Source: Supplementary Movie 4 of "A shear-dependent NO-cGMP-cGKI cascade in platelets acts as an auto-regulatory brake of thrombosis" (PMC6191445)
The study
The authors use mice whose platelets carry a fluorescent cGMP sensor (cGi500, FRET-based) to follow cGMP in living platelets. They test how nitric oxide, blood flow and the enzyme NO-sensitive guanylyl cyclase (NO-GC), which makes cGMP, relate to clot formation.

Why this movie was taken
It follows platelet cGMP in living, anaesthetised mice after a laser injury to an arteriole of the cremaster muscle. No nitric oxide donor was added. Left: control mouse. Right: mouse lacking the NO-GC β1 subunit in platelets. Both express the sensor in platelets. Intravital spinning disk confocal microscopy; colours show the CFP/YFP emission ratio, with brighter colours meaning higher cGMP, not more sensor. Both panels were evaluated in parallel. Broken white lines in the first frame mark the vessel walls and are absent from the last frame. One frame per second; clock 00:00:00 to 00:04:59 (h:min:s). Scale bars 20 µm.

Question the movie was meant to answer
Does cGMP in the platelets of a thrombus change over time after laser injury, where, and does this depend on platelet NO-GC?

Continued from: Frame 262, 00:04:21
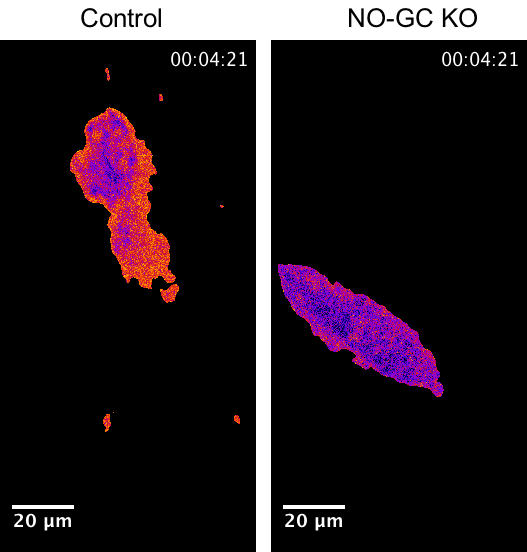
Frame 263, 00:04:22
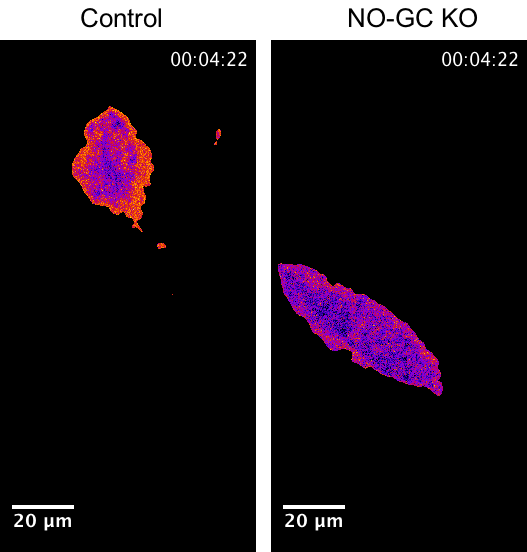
The control thrombus sheds its whole downstream end within one second, probably as an embolus, while its low-ratio upstream core holds. It breaks at the waist noted earlier, where flow would concentrate tension on few platelet contacts. The main mass shortens from about 58 to 37 µm, leaving a tapered stump with a stretched strand and a small separate fragment. Sensor signal falls sharply over some 320 µm² where the piece had been, while the core and its flanking lobe keep their outlines, so a focus shift alone is unlikely.

The lost piece was mostly high in ratio and faint, but included a lower, denser patch, so a lower ratio did not by itself secure platelets. In other thrombosis models, strongly activated core platelets are bound more firmly than the loose outer ones. NO-GC-made cGMP may weaken cohesion further, but shear at a thin neck could suffice, as when the knockout tail broke. The wall-held ball almost drops out of the ratio display, but faint signal persists in line with its site in the brightness recording, so its anchor may have survived.

Knockout platelets are essentially unchanged and remain low.

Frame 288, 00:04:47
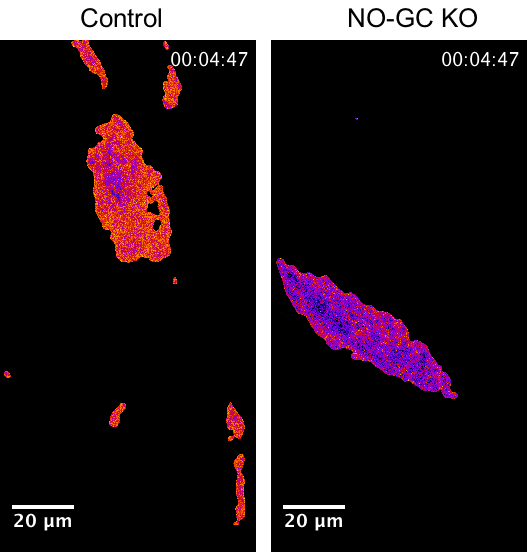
The control thrombus is rebuilding its high-ratio downstream end after the large loss, while its low-ratio core becomes much less visible. The downstream end lengthens by 270 s, shortens by 274 s, then reaches past the former stump by 287 s, making the mass about 48 µm long. High-ratio platelets meet the returning ball around open gaps; the ball is back at its old site, which supports an anchor at the wall.

The core stays low until 283 s, then shrinks sharply within 2-4 s. Its sensor brightness drops by about a third at the same moment, mostly between 283 and 285 s, and distant fixed clusters enlarge. The plane has therefore probably moved away from the packed core into fainter outer tissue. A rise in NO-GC-made cGMP would not be expected to dim the core this much or enlarge fixed clusters, so it is the less likely explanation.

Knockout platelets recede about 2-3 µm along parts of the luminal flank and draw out a short downstream knob. Their ratio stays well below the control, while continuing its slow upward drift as the mass thins, so reshaping continues without NO-GC but the high control zone does not appear.

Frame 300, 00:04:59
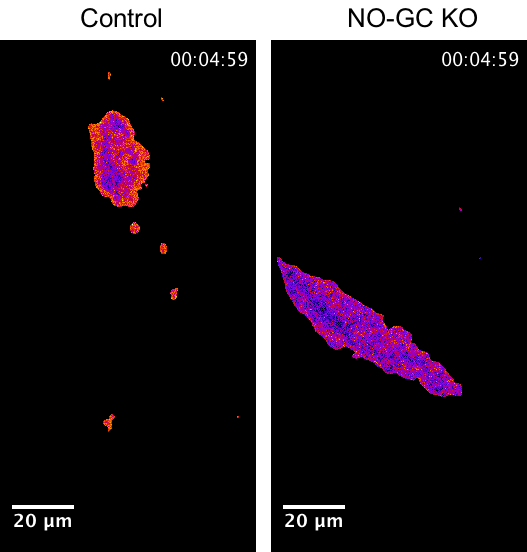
The control thrombus again sheds most of its rebuilt, high-ratio downstream end, while its low-ratio core remains. By 289 s it has shortened from about 49 to 32 µm; distant clusters change far less at that moment, so embolisation fits better than focus. A ball about 5 µm across stays at the old site, supporting a wall anchor. The core becomes visible again from 289 s and extends along its flank and into the upstream end as distant clusters fade and its own sensor signal brightens. Its earlier disappearance was therefore probably focus, not NO-GC-made cGMP.

Knockout platelets form a notch a few micrometres deep in the luminal flank near the downstream end, and the tail sheds fragments before its end broadens. All still read below the control, but above their own level two minutes earlier, as the thinned mass is dimmer.

Overall, control platelets read higher than NO-GC-deficient ones throughout, and high-ratio outer zones surround a lower core. Within each thrombus, however, the ratio follows sensor brightness so closely, knockout included, that the core-and-shell pattern cannot be taken as a cGMP map by itself. The movie cannot establish whether cGMP limits thrombus size or stability, because the knockout also sheds and only one vessel per genotype is shown.

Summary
Platelets captured after vessel injury cohere into a thrombus that flow continually adds to and strips. In control platelets, NO-GC probably makes cGMP from endogenous NO, while phosphodiesterases remove it.

Both thrombi began at one wall at about 10 s and were established by 21 s. Control platelets already read higher, and by 29 s a broad high-ratio zone lay along and beyond the injured wall, while denser platelets toward the lumen read low. By 88 s a low-ratio core was largely surrounded by a high-ratio shell, at a width of about 60 µm. From 92 s the control lost outer platelets faster than it gained them, narrowing to about 37 µm by 129 s. Its downstream end then broke off and rebuilt repeatedly, with large losses at 262 s and 289 s.

Knockout platelets kept growing to about 126 s, shed tails (92, 126 and 129 s) and then thinned toward the wall into a narrow spindle. Their ratio stayed below the control's, but crept up after about 156 s as the mass dimmed. Rapid growth, shrinkage and stabilisation are usual for non-occlusive arterial thrombi (PMC13004377); the knockout's later turn to shrinkage would fit loss of a brake, but one pair cannot show it.

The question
The movie answers this partly. Dependence on NO-GC is its best-supported answer: control platelets read higher than knockout ones throughout, and still do, by a smaller margin, where the companion recording of the same thrombi shows equal sensor brightness. That comparison assumes both panels share one brightness scale.

Where is less secure. The ratio is high in outer zones and low in a core, as expected if outer platelets make more cGMP. But it follows sensor brightness almost exactly, in the knockout too, with no further difference between wall and lumen sides. Much of the control's broad high zone is faint, diffuse signal over the wall. Packing, background and out-of-focus light may therefore draw much of the pattern.

When is least secure. Platelets of a given brightness read the same early and late in both genotypes, so no thrombus-wide cGMP rise or fall is shown. Turnover and focus explain most local changes.

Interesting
1. The asymmetry runs against a simple flow-exposure rule: low-ratio platelets lay close to the lumen (101 and 143 s), while the flank over the injured wall stayed high. In the authors' flow-chamber movie, stopping flow lowered platelet cGMP even with an NO donor present, so flow dependence is plausible. Sure of the pattern, unsure of the cause. Test: map flow, wall position and cGMP in three dimensions, and block endothelial NO synthase.

2. The faint, high-ratio downstream end repeatedly broke away and regrew toward a ball at the wall (188-299 s), while the dense core held. cGMP may weaken cohesion, or outer platelets may simply be less activated. Fairly sure of the turnover, unsure of cGMP's role because the knockout also sheds. Test: image P-selectin and calcium with cGMP, and score embolisation in many vessels.

3. The knockout shows the same link: its rims and seams read high, its core low, and the whole mass reads higher as it dims. NO-GC-independent cGMP is possible but less likely than packing or background. Test: express a binding-dead cGi500, subtract background locally, and compare genotypes at matched brightness.

